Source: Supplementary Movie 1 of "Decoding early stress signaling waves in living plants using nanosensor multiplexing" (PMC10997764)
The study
The authors infiltrate carbon-nanotube sensors into leaves of living pak choi and image their near-infrared fluorescence under a 785 nm laser. One sensor reports hydrogen peroxide (H2O2, a reactive oxygen species, ROS), one the hormone salicylic acid (SA); a third, inert one is the reference. They compare several stresses.

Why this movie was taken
It is the mechanical wounding case. A toothpick wound is made across the midrib about 1 cm above the sensor spot, at 15 min by the movie legend (the methods say about 10 min). Left panel, red border: H2O2 map, 0-50 µM, black through purple and orange to white. Right panel, blue border: SA map, 0-40 µM, black to cyan. The two sensors sit in separate leaf areas, so the panels do not show the same tissue. Concentrations are calculated from sensor dimming; brighter means more. Recording lasts about 4 h, 30 s per original frame; the printed clock appears to be h:min. No scale bar.

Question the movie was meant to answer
Do local H2O2 and SA levels change after wounding, and if so when, where and for how long?

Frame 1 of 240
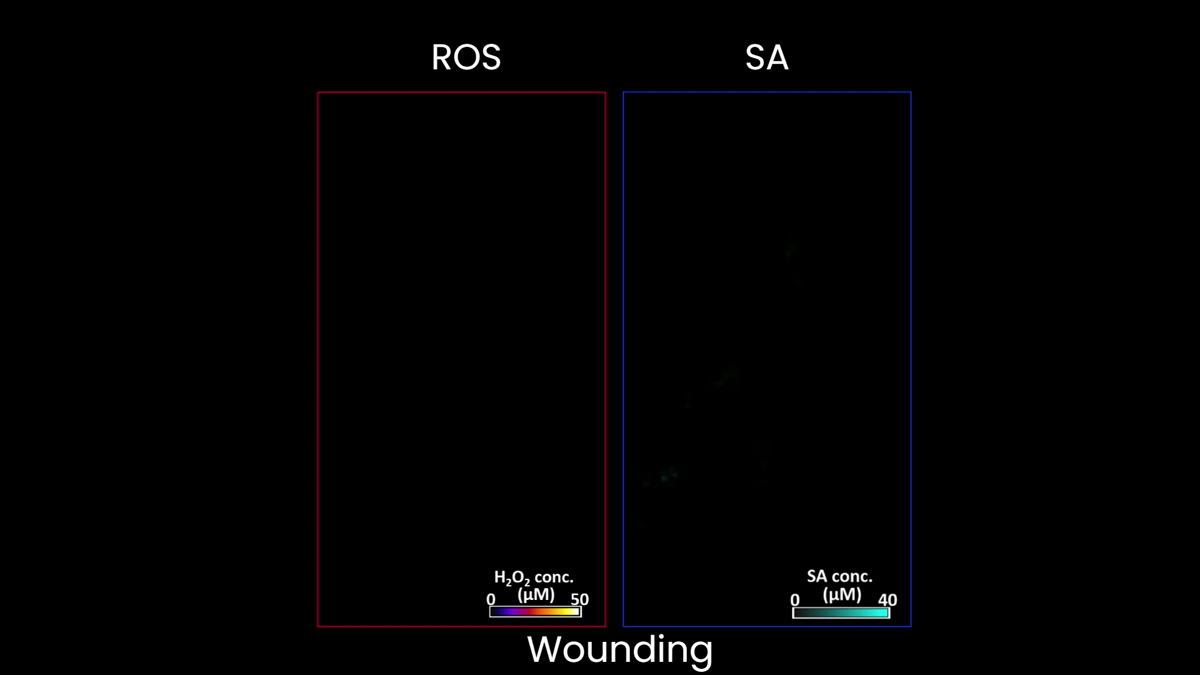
The leaf is an intact, living pak choi blade whose mesophyll has been infiltrated with nanotube sensors, one patch reporting H2O2 and a separate patch reporting salicylic acid. Unstressed leaf cells constantly make some H2O2, in chloroplasts, peroxisomes and mitochondria, and catalase and peroxidases keep it low. In other plants, wounding opens calcium channels and activates NADPH oxidases (RBOH) at the plasma membrane. These make superoxide in the cell wall space, which becomes H2O2, and each cell can trigger the next, often along the veins. The midrib wound, about 1 cm away, therefore tests whether undamaged tissue receives that signal. SA, made mainly from chorismate in the chloroplast, is best known from defence against biotrophic pathogens, whereas jasmonate usually dominates wound responses, so an SA rise is not a given.

At this point the leaf is at rest, before the wound. The H2O2 patch shows no detectable signal, and the SA patch shows only a few very faint spots, probably noise or uneven sensor loading rather than hormone production. Because concentration is calculated from sensor dimming, black probably means no rise above the starting level, not a complete absence of H2O2 or SA.

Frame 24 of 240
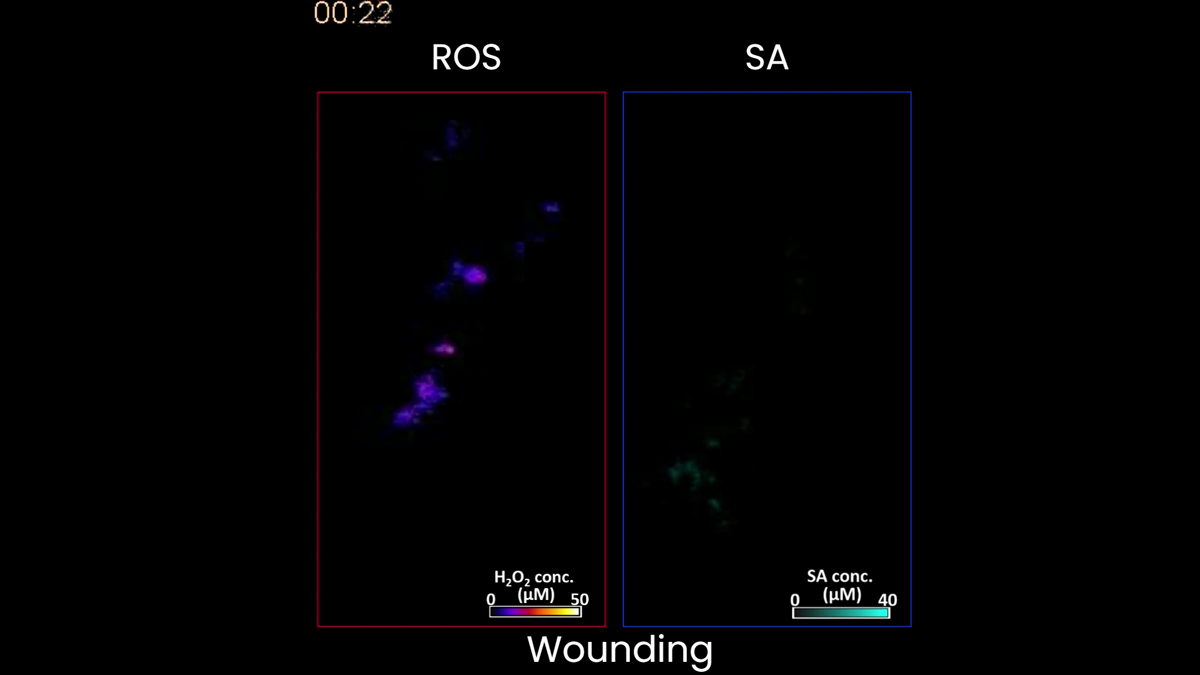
The undamaged tissue about 1 cm from the wound is now accumulating H2O2. By 00:22 several separate clusters of the sensor patch have lit up, reaching very roughly 10-20 µM, with most of the rise after 00:19. H2O2 would need many hours to diffuse 1 cm, so a faster signal probably arrived and made these cells produce their own, perhaps through calcium and RBOH. The first lasting signal is an isolated spot, from about 00:10; the end of the lower cluster nearest to it follows at 00:19, and the central cluster on its other side at 00:20-00:22. A second early spot near the far end of the patch fades by 00:19. The response therefore seems to begin inside the patch rather than as a front from one edge, though uneven sensor loading could shape this. The isolated spot starts before the wound by the legend but at about the wound by the methods, so the exact delay is uncertain.

SA steps up slightly at 00:05 and holds, then climbs about fourfold in its lower area between 00:13 and 00:22, to about 5 µM at its strongest spots. The first step precedes wounding, but the main climb starts close to it, so both a small wound response and baseline drift are possible. Its early faint spots persist and spread in place, so they were not random noise, as I had suggested.

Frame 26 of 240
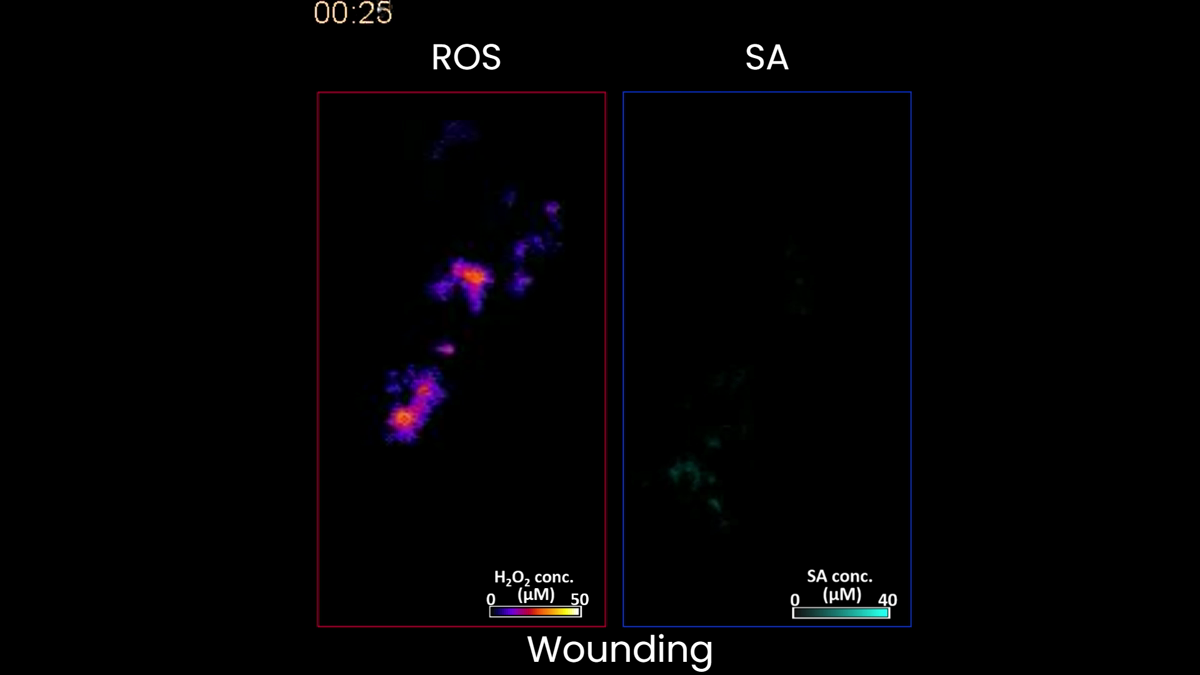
The responding tissue is now making H2O2 faster than catalase and peroxidases can remove it. Between 00:22 and 00:25 the two main clusters climb together from very roughly 10-20 to about 30 µM at their centres, a net gain of several µM per minute. Such a steep, near-simultaneous rise in separate places suggests enzymes being switched on in each, probably RBOH, rather than H2O2 spreading from one source.

The clusters mainly brighten in place while their edges widen and weak neighbouring patches appear. Cells may be recruiting their neighbours, but H2O2 diffusing over short distances, or weaker areas only now crossing the display threshold, would look the same. One small spot between the clusters barely changes, so not every sensor-bearing site follows this surge.

SA keeps edging up in the lower area of its own patch, by roughly a quarter, with no surge to match the H2O2. That small a gain could still be drift.

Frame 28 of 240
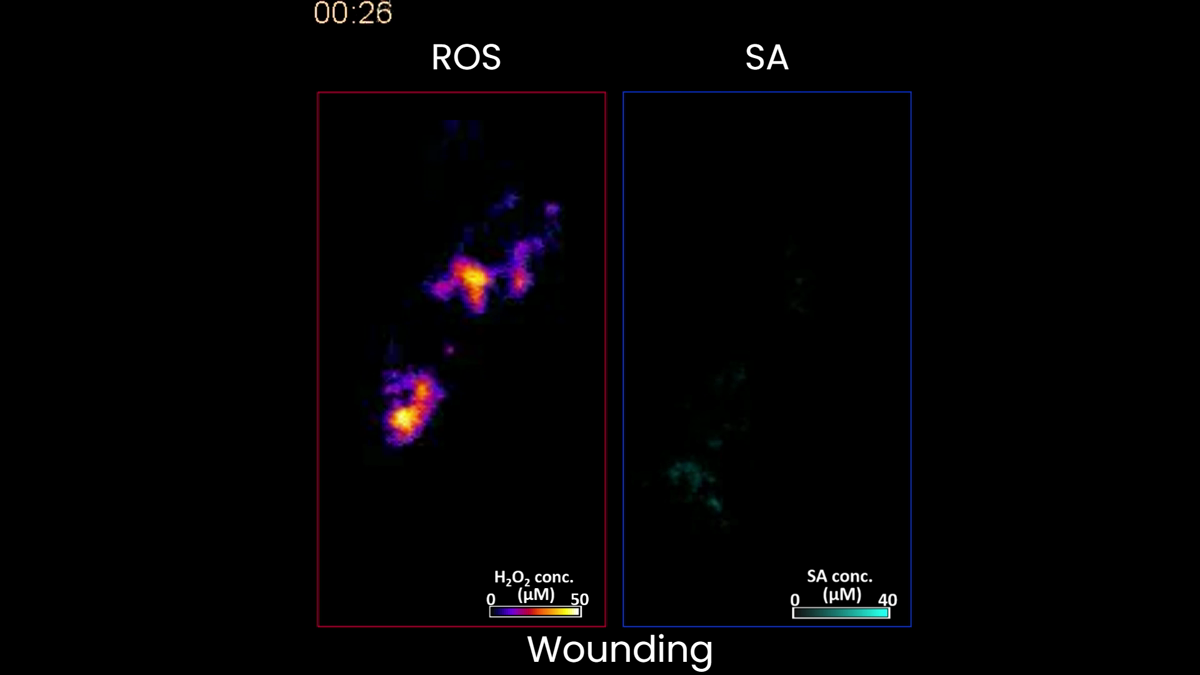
The H2O2 burst is still building, with no sign yet that scavenging has caught up. By 00:26 both main cluster centres reach very roughly 40-45 µM, up from about 30, and most of that gain comes late in the interval. This quickening would fit positive feedback: in Arabidopsis, wall-space H2O2 is sensed by the receptor kinase HPCA1, which opens calcium channels and can further activate RBOH. Nonlinear sensor calibration could also exaggerate the late step.

A weaker neighbouring cluster is now joining in, reaching perhaps 20-25 µM, and a faint bridge links it to the central one. Because this neighbour brightens at its own centre, local production is likely; the bridge itself could be cell-to-cell relay, short-range diffusion or threshold crossing.

Meanwhile the small spot between the main clusters shrinks and fades, so removal may already exceed production there. Its decline argues against one uniform optical change creating the whole surge. SA also rises, by about two thirds across its lower area, with the strongest spots near 8-9 µM. Both sensors therefore climb together in separate tissue, which would fit one wound signal driving both or a shared optical change adding to each.

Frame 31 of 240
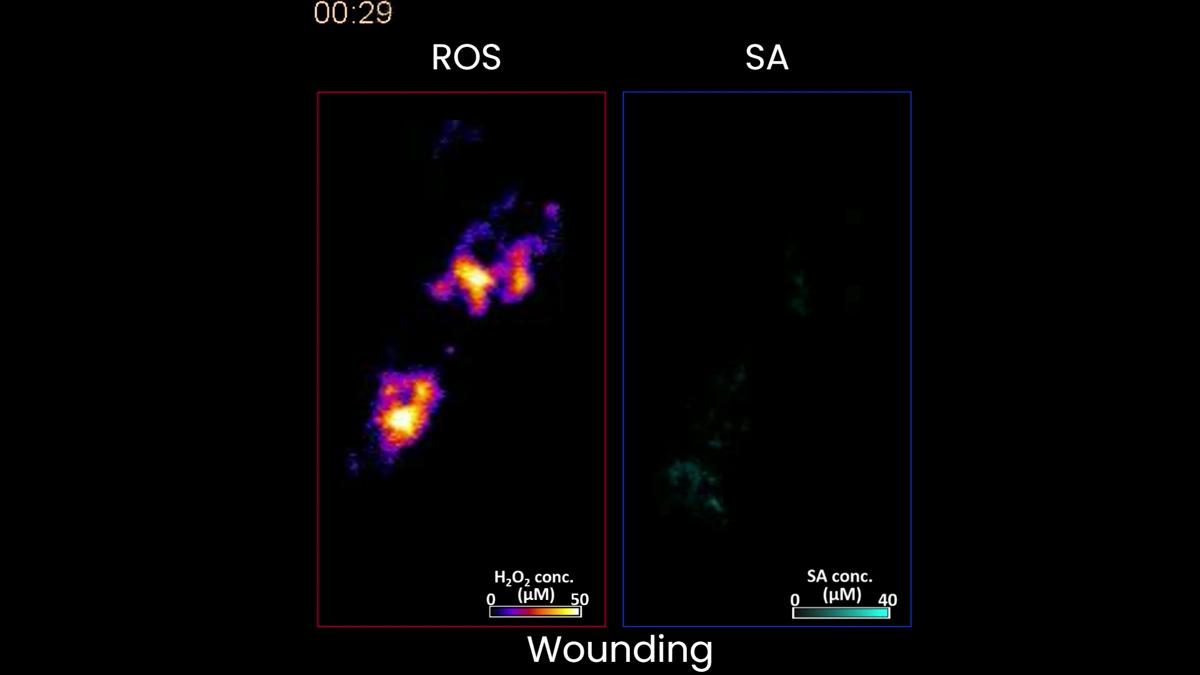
The H2O2 burst keeps growing, and the late-responding cells now account for more of the rise. The weaker neighbouring cluster climbs from about 20-25 to roughly 35 µM by 00:29, and the lagging corner of the cluster farther down the patch also rises sharply. The two main centres gain only about 5-10 µM, approaching 50 µM. Catalase and peroxidases may be starting to restrain these leaders, but the display tops out at 50 µM and the sensor may be saturating, so this is not yet evidence of a plateau.

H2O2 also extends along opposite margins: a weak rim forms on the side of the central cluster facing away from the lower one, and a faint patch appears beyond the lower one. This fits local recruitment around several sites better than one front sweeping from the wound, though threshold crossing remains possible. A dark pocket inside the rim stays dark, probably because it lacks sensor or its cells scavenge H2O2 strongly. The small isolated spot keeps fading.

SA gains about another quarter in its lower area, and a first trace appears in its upper area. The rise is continuing, but it is still small enough for drift.

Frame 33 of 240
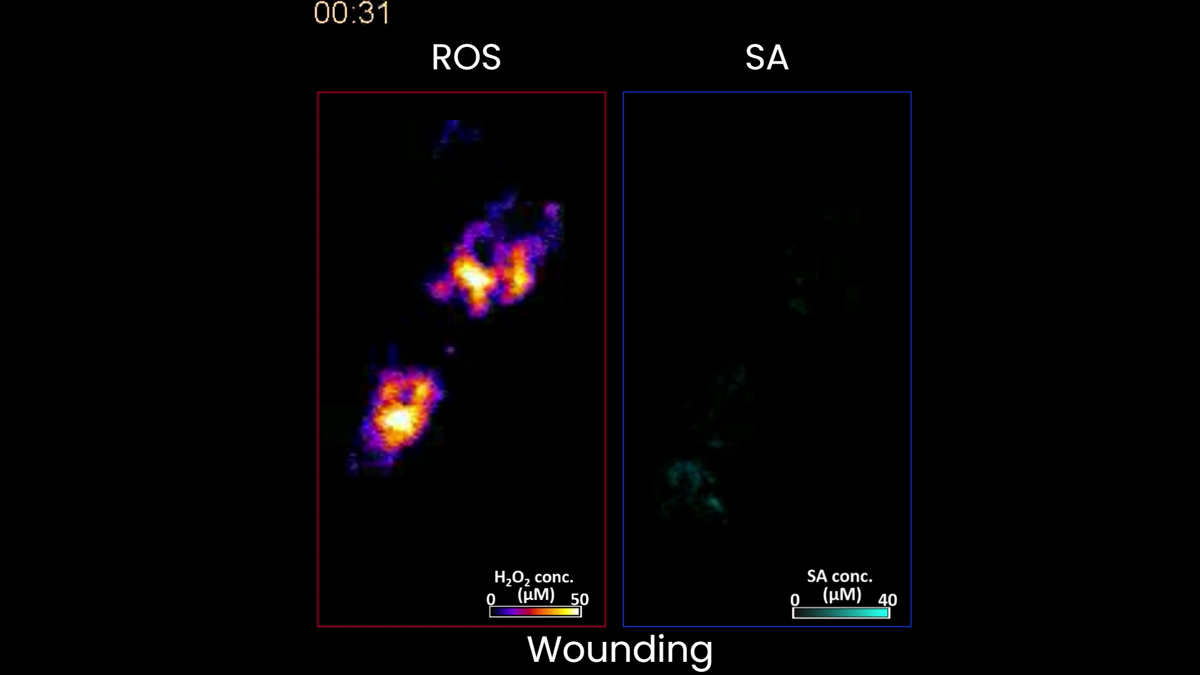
The burst is now growing mainly by filling in tissue between and beside the strongest sites. Between 00:29 and 00:31 the leading centres stay near the 50 µM display limit, so any slowing there remains hidden. The later neighbouring cluster reaches roughly 40 µM, and the bridge joining it to the central cluster rises to about 20-25 µM. In the lower cluster, the lagging corner catches up around a weaker core, and the outer edge widens slightly.

Cells in these gaps may be switching on their own production, but H2O2 can probably diffuse a few hundred micrometres through wet cell walls in two minutes. Without a scale bar, the two cannot be separated. The pocket beside the central cluster stays dark despite strong neighbours, and a small side lobe barely changes, so spread is not uniform.

The isolated spot has stopped fading, suggesting production and removal are balanced there. SA's trace increase did not last: its upper area dims while the rest holds steady.

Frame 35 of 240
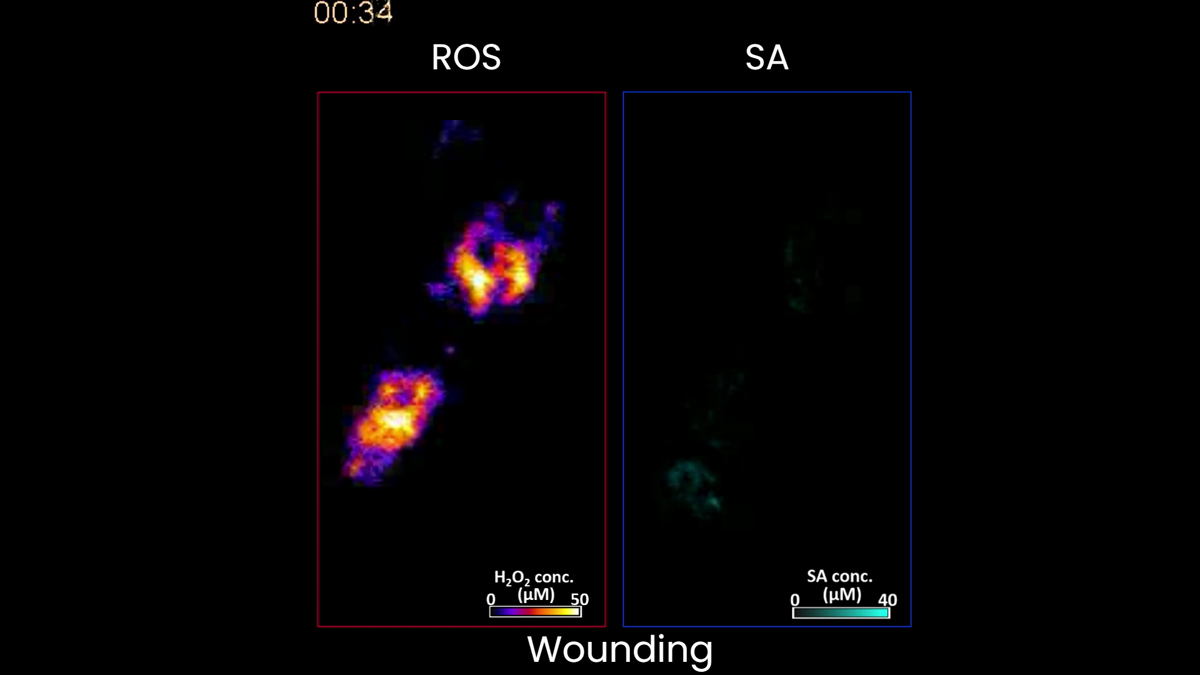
The H2O2 burst is now moving into new tissue while some earlier responders start to recover. The lower cluster grows mainly at the end facing away from the central one: by 00:34 its outer flank has climbed from roughly 10-15 to 30-35 µM. At the far tip, a separate spot reaches perhaps 25-30 µM across a weaker gap. Diffusion from the core should give a smooth downhill gradient, so this second peak suggests that tip cells make their own H2O2, though uneven sensor loading could also create it.

The side lobe of the central cluster falls from about 25 to 10 µM, mostly in the last minute, and the central core's brightest area shrinks. Scavenging or reduced production is probably winning there, while the neighbouring cluster and the arc still gain. These opposite changes argue against one uniform optical drift, and the drop shows that the sensor signal can reverse.

SA gains only a trace streak in one area while dimming in another, still no clear response.

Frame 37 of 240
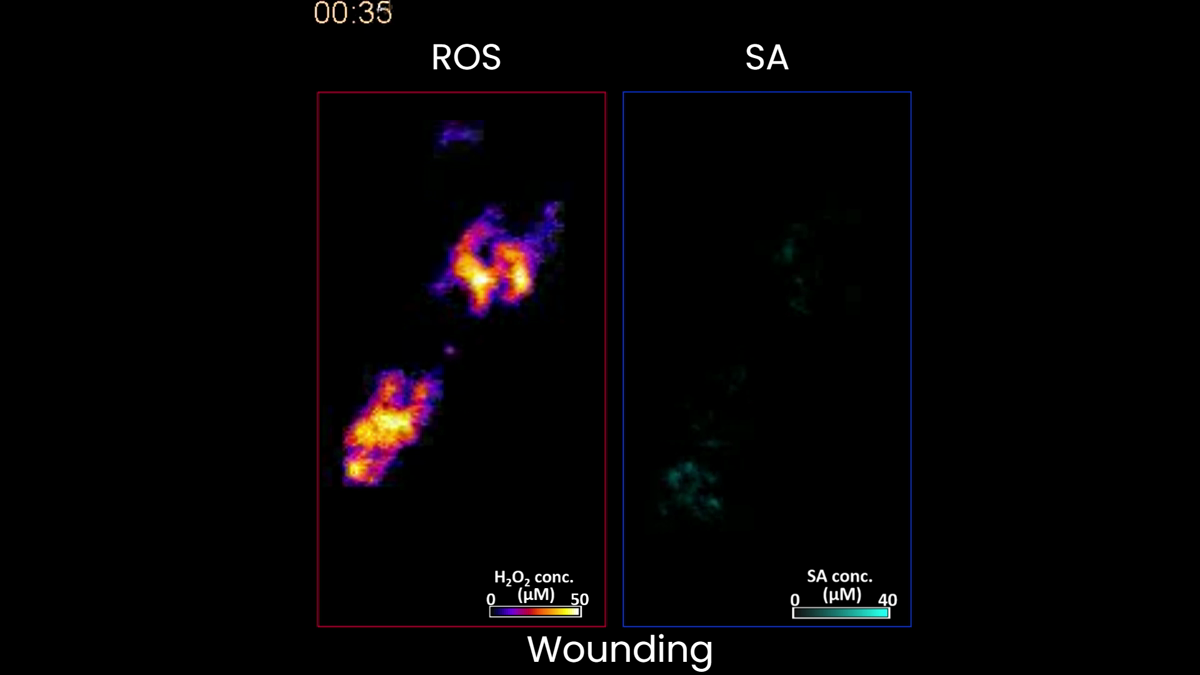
The lower cluster is now at two different stages of the burst: its far tip is still climbing while the end facing the central cluster recovers. By 00:35 the tip has risen from roughly 25-30 to 40-45 µM, mostly in the last half-minute or so. Over the same interval the two spots at the opposite end fall to about 25-30 µM, the weak tissue between them drops to near the bottom of the scale, and the core slips slightly below 50 µM.

The tip's own peak, with weaker tissue still separating it from the core, strengthens the case for local production there. Production has probably slowed, or scavenging increased, where the burst began earlier. Local leaf bending could mimic a gain at one end and a loss at the other, but the isolated spot and central cluster hold their positions, making whole-leaf drift unlikely.

The central cluster changes little, and its side lobe has stopped falling. The faint patch beyond it strengthens slightly. SA's trace streak becomes a small faint spot, still too weak to call a response.

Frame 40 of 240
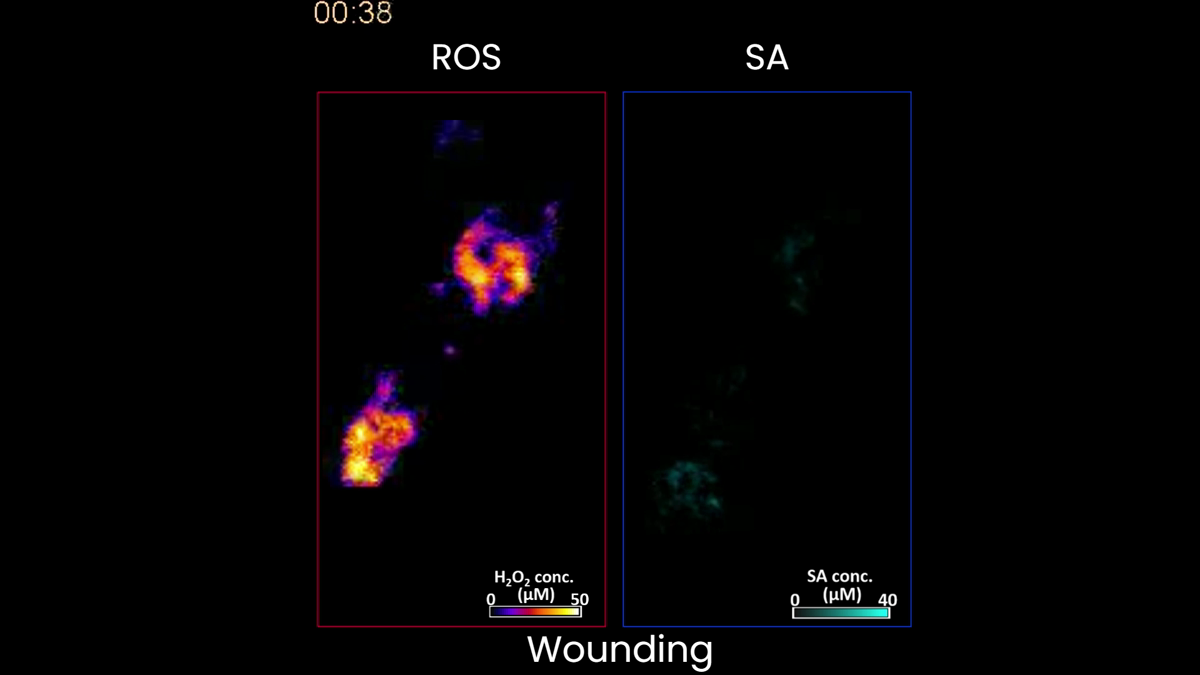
The H2O2 burst has passed its peak in the early responders, while the far tip of the lower cluster is still climbing. By 00:38 the lower core has dropped from just under 50 to roughly 30-35 µM. Of the two spots facing the central cluster, one has vanished and the other is near 15-20 µM. The tip meanwhile reaches about 45-50 µM and merges with the flank beside the core. These sites change in place, so the pattern looks like a pulse of production passing through this tissue, with scavenging behind it. Local bending remains possible, and the straight lower edge is probably an analysis boundary that could hide further spread.

The central core also slips below the display limit, to about 40-45 µM, finally showing that this leader has peaked. Its neighbour weakens slightly, the side lobe separates as its link fades, and the faint patch beyond dims. The isolated spot stays steady, so its production and removal still balance.

SA brightens faintly in its upper area, within its earlier fluctuations.

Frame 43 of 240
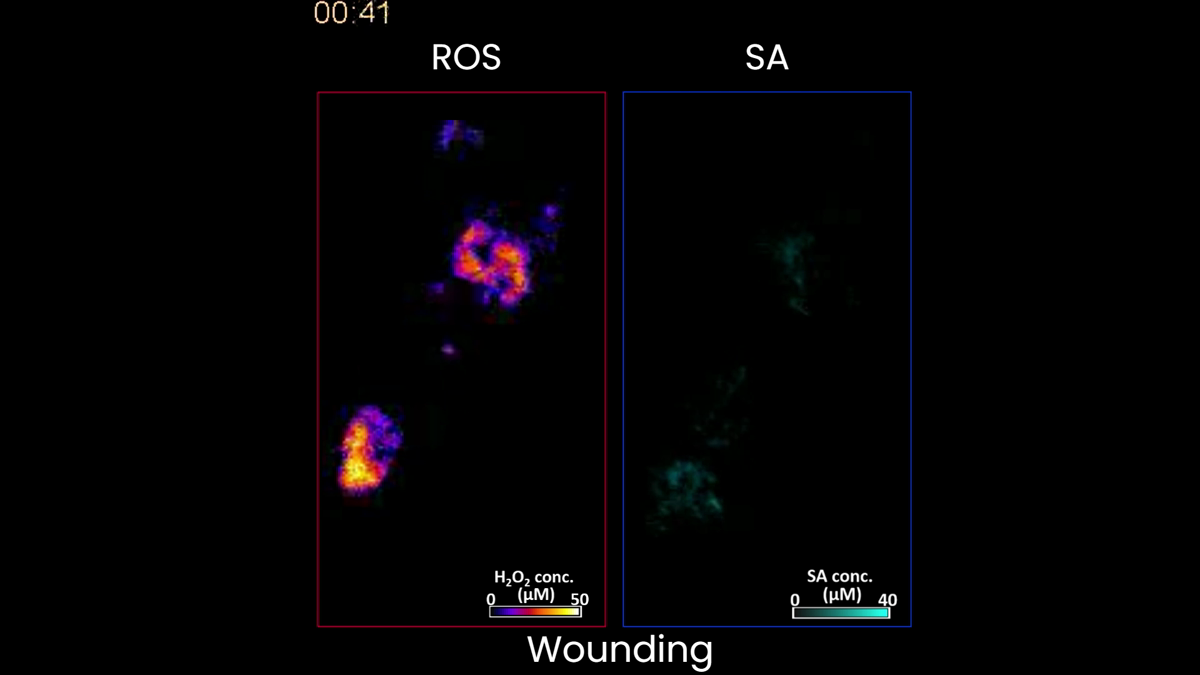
Removal of H2O2 now outpaces production across most of the responding tissue. By 00:41 the early core of the lower cluster has dropped from about 30-35 µM to near the bottom of the scale, tissue between it and the flank holds only 10-15 µM, and the last spot facing the central cluster is gone. Neighbouring tissue gains no comparable amount, so the H2O2 is probably being broken down by catalase and peroxidases while RBOH activity wanes, rather than simply spreading out. The late tip stays near 45-50 µM, but it has stopped climbing and its flank begins to dim. Its edge is now rounded and slightly past the earlier straight limit, so that limit was not a fixed analysis boundary as I suggested.

The central cluster and its later neighbour fall to about 25-35 µM, but unevenly: the lobe facing the lower cluster collapses, mostly in the last minute, while the rim on the opposite side still gains slightly. Both clusters are thus clearing first on the sides that face each other, as if the pulse moves outward from the gap between them. The isolated spot in that gap and the dark pocket keep their places, so the leaf has probably not shifted.

SA reaches its highest level so far, about 10-12 µM at the strongest lower spots, and its upper area clearly joins at about 5 µM; this could be an early small response or drift.

